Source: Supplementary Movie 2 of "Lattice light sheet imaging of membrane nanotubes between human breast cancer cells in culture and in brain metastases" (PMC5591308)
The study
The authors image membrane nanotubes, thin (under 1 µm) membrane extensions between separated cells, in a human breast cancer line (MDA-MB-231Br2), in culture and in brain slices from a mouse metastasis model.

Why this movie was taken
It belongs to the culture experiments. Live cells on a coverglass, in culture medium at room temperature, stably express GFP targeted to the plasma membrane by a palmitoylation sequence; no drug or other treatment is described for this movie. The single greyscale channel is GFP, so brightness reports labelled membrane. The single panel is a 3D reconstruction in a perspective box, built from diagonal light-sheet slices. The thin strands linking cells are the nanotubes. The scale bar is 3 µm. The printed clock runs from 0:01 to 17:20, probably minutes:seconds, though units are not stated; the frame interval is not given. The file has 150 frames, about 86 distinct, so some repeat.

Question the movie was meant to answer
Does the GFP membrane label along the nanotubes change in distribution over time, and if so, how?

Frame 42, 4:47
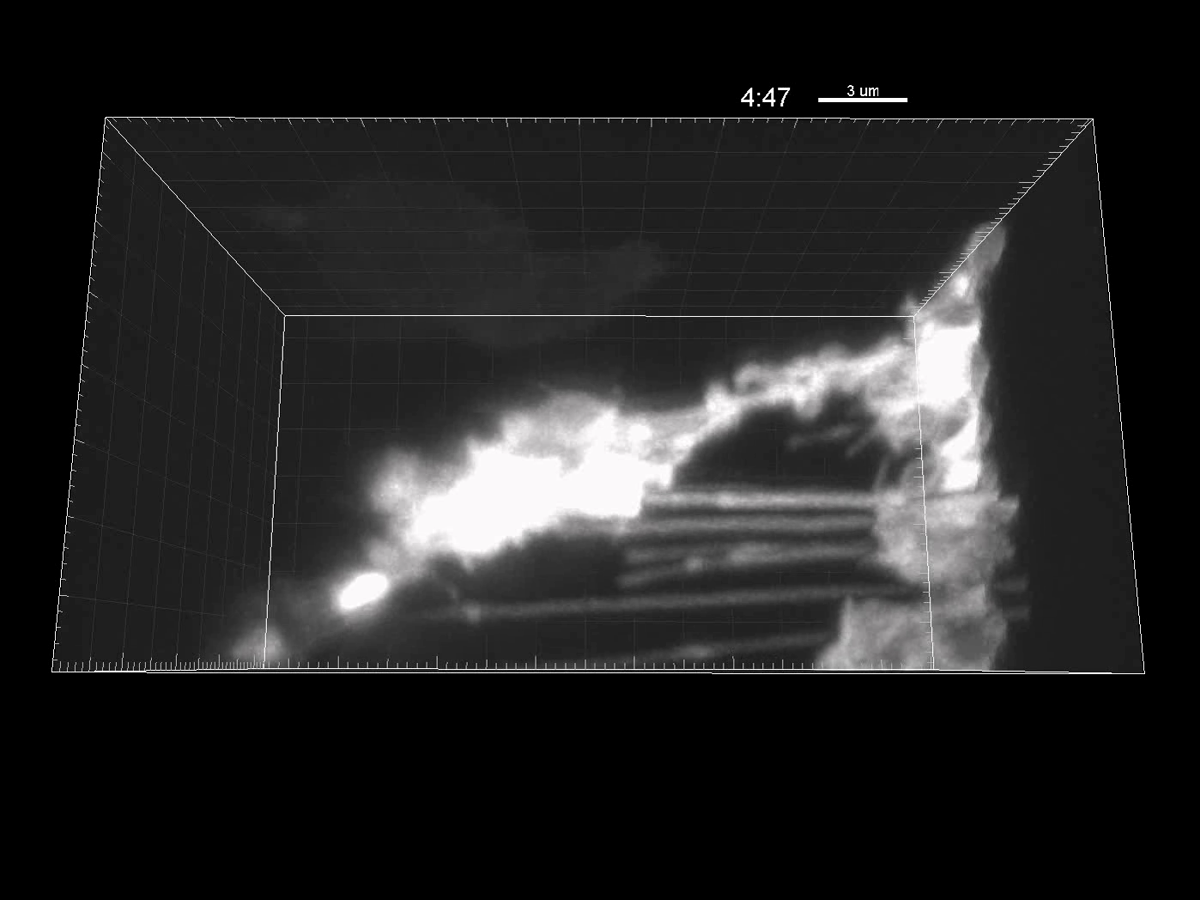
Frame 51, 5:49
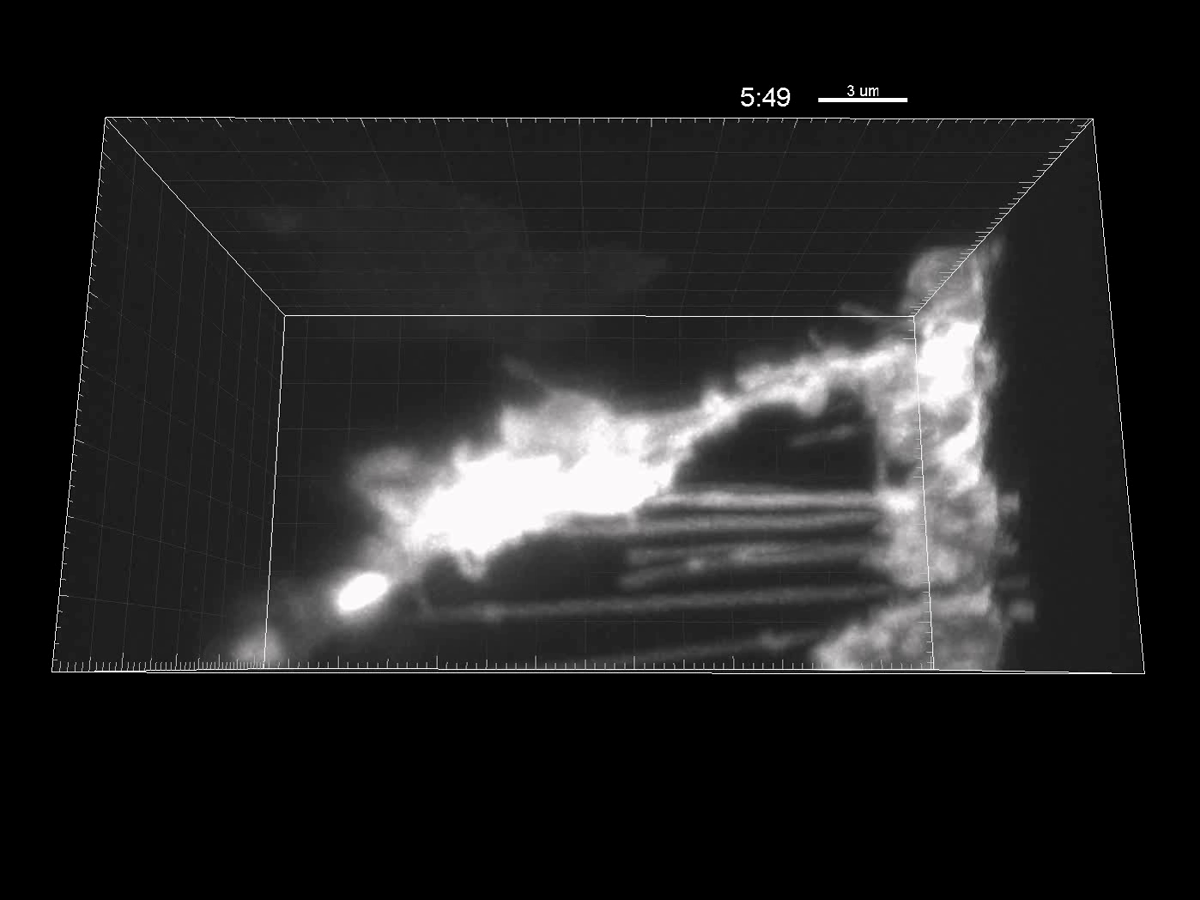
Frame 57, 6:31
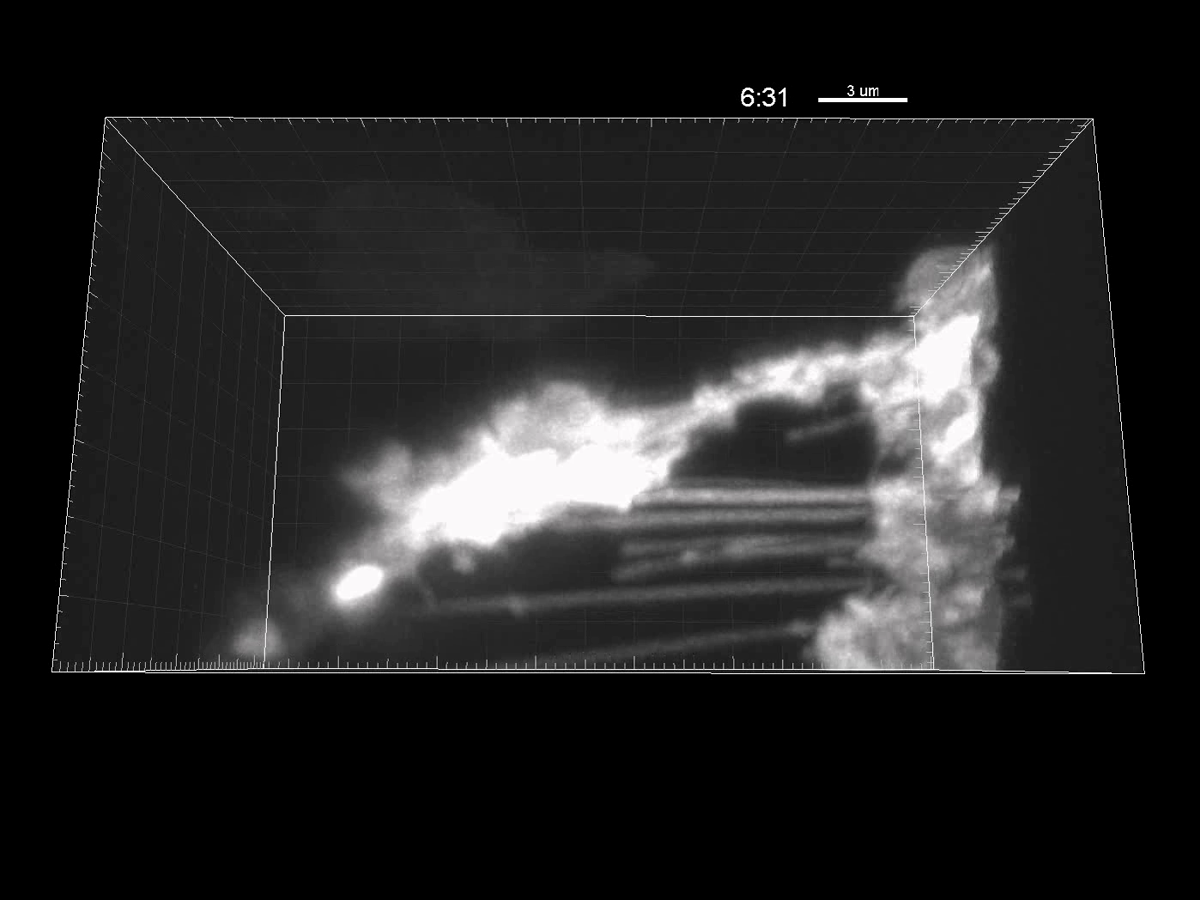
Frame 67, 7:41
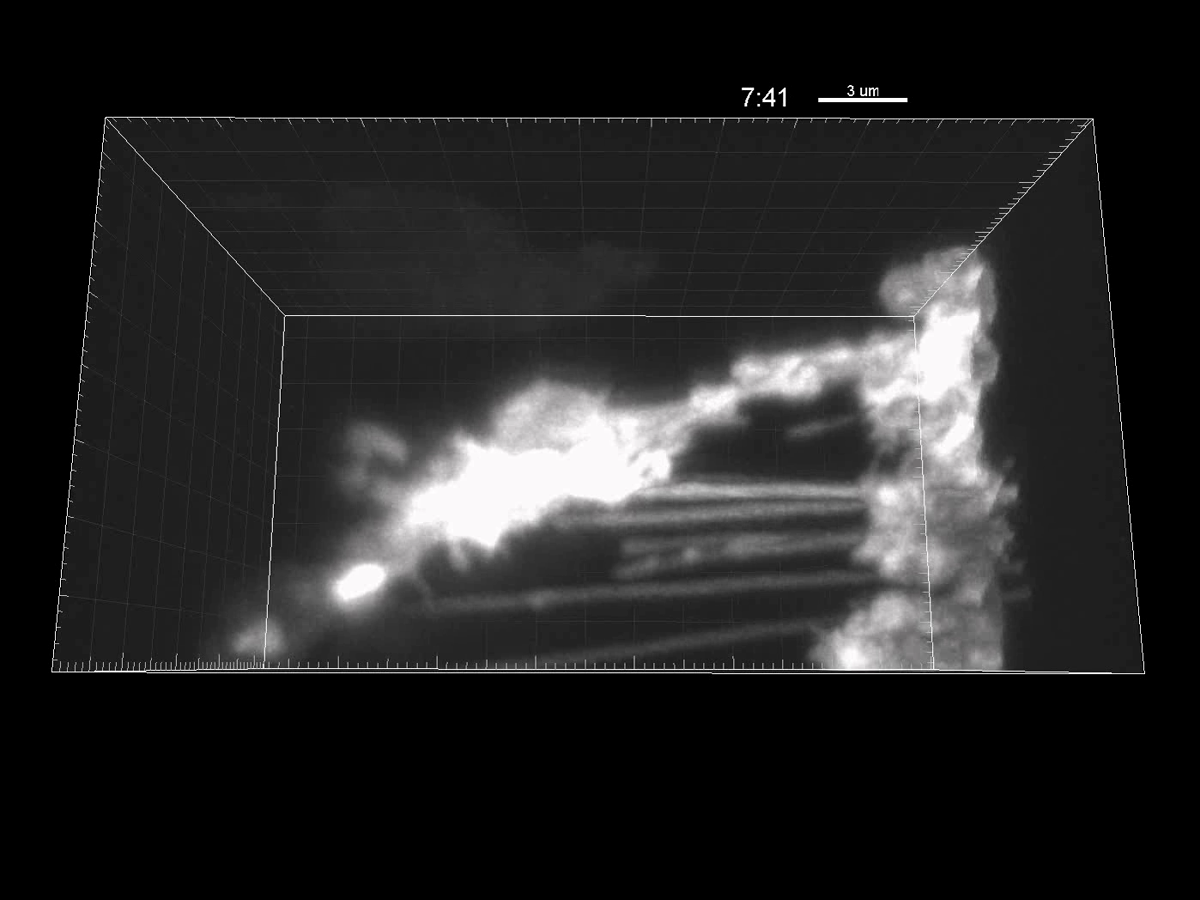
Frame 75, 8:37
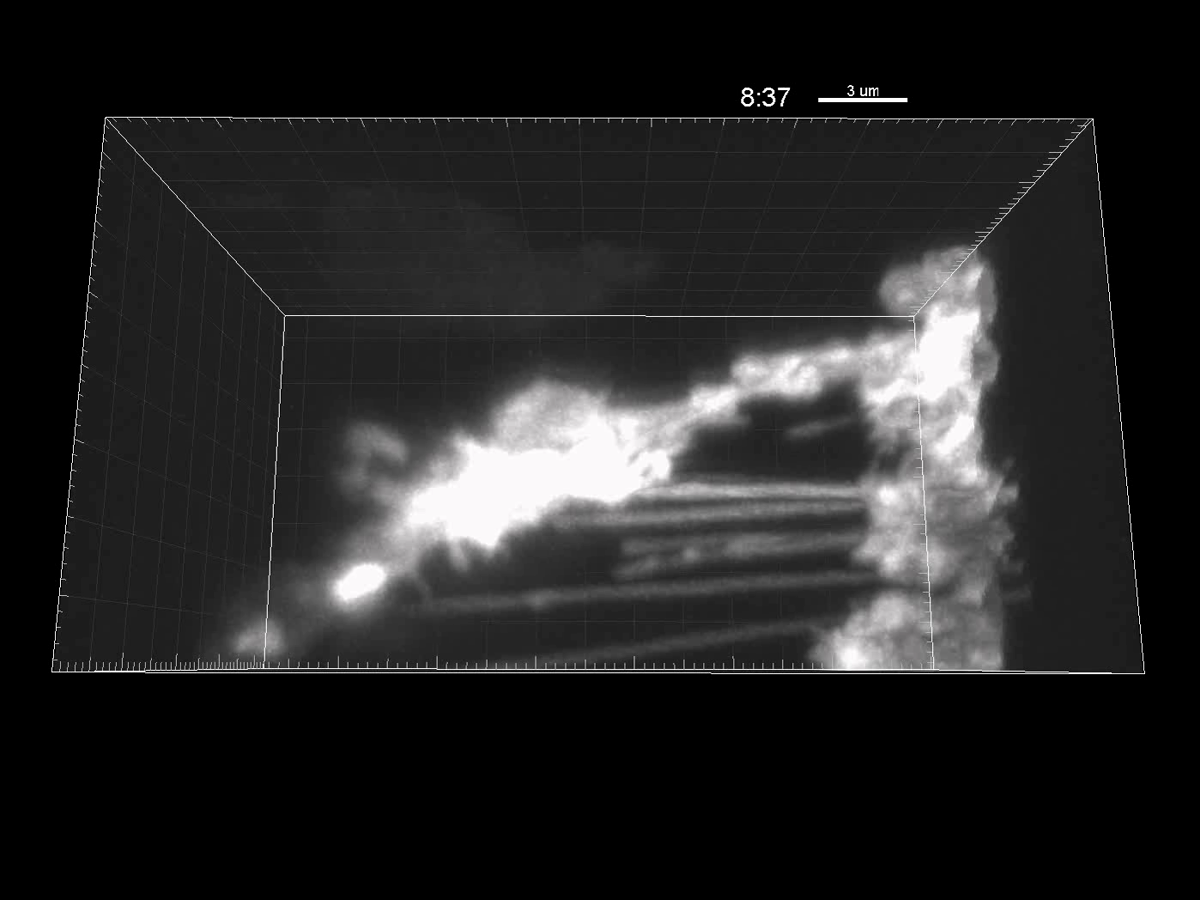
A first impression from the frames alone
One membrane packet crosses most of a nanotube slowly and without a visible reversal. The frames show a bead near the brighter cell at 4:26 that lies closer to the ruffled cell in every later distinct volume until 15:14. It covers about 11 µm at a mean near 0.018 µm/s by the notes' estimates, while the middle tube's swelling stays almost fixed. Sustained microtubule motors usually run much faster, and free diffusion should spread or reverse. Inference: the bead is carried by actin or membrane flow, or by short repeated runs. Identity is inferred across gaps of about 65 s.

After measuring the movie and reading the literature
Membrane bead crawls along a nanotube (already published)
One bright speck of labelled membrane crawls one way along a thin tube joining two cancer cells, about 11-12 µm in 11 minutes, and the source paper already shows this same speck as its example of a behaviour it calls common.

What cannot be tested comes first. Nothing in this movie shows what drives the bead, and volumes 65 s apart cannot prove that it is one object. The other movies are a static rotating view and a brain-slice sweep, so 0 of 2 can test repetition.

What is seen: on the lower tube between a bright and a ruffled cell, a bright bead appears in 12 of 17 distinct volumes, frames 29 to 132. It is further toward the ruffled cell each time, 11 of 11 steps. A random walk does this in 0.09% of simulations. A swelling on a neighbouring tube, followed in all 17 volumes, shifts 18 px the other way, so drift is excluded. From frame 39 the bead covers 343 px, about 11-12 µm, near 18 nm/s; perspective leaves the scale uncertain.

Some measurements cut the other way. A strong peak at frame 11, where a side process touches the tube, is gone at frame 20. If it was the same bead, it once moved back, so 'no reversal' applies only from frame 29. Brightness varies 2.4-fold. Two other tubes show short rightward runs of two steps each, but fainter upper-tube peaks move left. An off-tube control was contaminated by neighbouring structures.

One moving packet is the best reading (about 90%). Its drive is inference only. Virus particles riding actin protrusions move at 2.2 µm/min and actin flow at 2.5, near the source paper's mean of 2.7 but twice this bead's 1.1. Short microtubule-motor runs and membrane flow remain open. The first reader's mechanism is reasonable and untested.

The source paper already reports this. Figure 2e arrows this bead at 0, 390 and 650 s, and Figure 2f plots tracks from 22 nanotubes. The text calls the motion unidirectional and incompatible with a random walk, infers motor transport, and calls it representative of most clearly seen nanotubes. Figures 1 and 3 do not show this experiment.

One detail goes unmentioned: this bead's last four steps are 2.3 times faster than its first four, where the text says nearly uniform. Tube width suggests perspective is not the cause, though glow near the bright cell weakens that test. It is one bead, and other published tracks also curve upward. The finding is real, and it is the example the movie was published to show.

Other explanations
1. Short repeated microtubule-motor runs (about 25%). For: the authors infer active motor transport; 65 s sampling would hide runs and pauses. Against: slow net speed. Untested.
2. Membrane flow of the tube into the ruffled cell (about 20%). For: speeding up toward that cell. Against: the middle-tube swelling stays and upper-tube peaks include leftward ones, though those are other tubes; the bead's own tube has no second mark. Untested.
3. Separate beads in sequence (about 7%). Against: one main peak moving evenly in 12 volumes. Faster imaging is needed.
4. Free diffusion (under 1%): 11 of 11 steps one way, 0.09% under the null; the authors also reject a random walk.
5. Drift or a crossing structure (about 3%): drift is the other way, and the bead stays on the tube as the tube rises in the image. Depth could not be examined in a single rendered view.
6. Other or unknown drive (about 5%).
Drive percentages (actin 50, rivals 1, 2 and 6) sum to 100; rivals 3-5 are about identity.
Origin: a side process touching the tube near x=474 (f11, f39) may have left the bead; cannot tell.

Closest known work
PMC5591308 (opened): nearest, the same bead and movie, with slow one-way motion plotted. It differs only in calling speed nearly uniform and inferring motors. Left as new: at most this bead's 2.3-fold speed-up in the rendered view, n = 1.
PMC2518865 (opened, passages): virus on actin protrusions moves one way at 2.2±0.8 µm/min, matching actin flow, and is sensitive to actin and myosin drugs. Same: slow directed motion. Differs: external virus on protrusions, not cell-to-cell tubes.
PMC9806176 (opened, searched for gondola, velocity, speed): no cargo speed found.
PMC7018976 and PMC6334941 (abstracts only): theory of nanotube beading and of particle mobility in membrane tubes.

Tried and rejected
The 150 frames are 17 volumes plus compression residue, so frame counts were not used. The first crop missed the tube. Drift tested and rejected. Perspective as the source of the speed-up tested with tube width: it points the other way, with a caveat for glow. Off-tube control run but contaminated by neighbours. The lowest-tube kymograph was spoilt by box ticks in early volumes. Its peaks in f20 (734 px) and f29 (786 px) do not fit the f39-f57 bead. Upper-tube tracks are too short and noisy for a speed. No secure match to one Fig 2f curve. Earlier wording that the bead 'keeps its brightness' is withdrawn. Seven of the eight literature searches gave leads only at abstract level, apart from the papers opened; no closer nanotube speed was found.

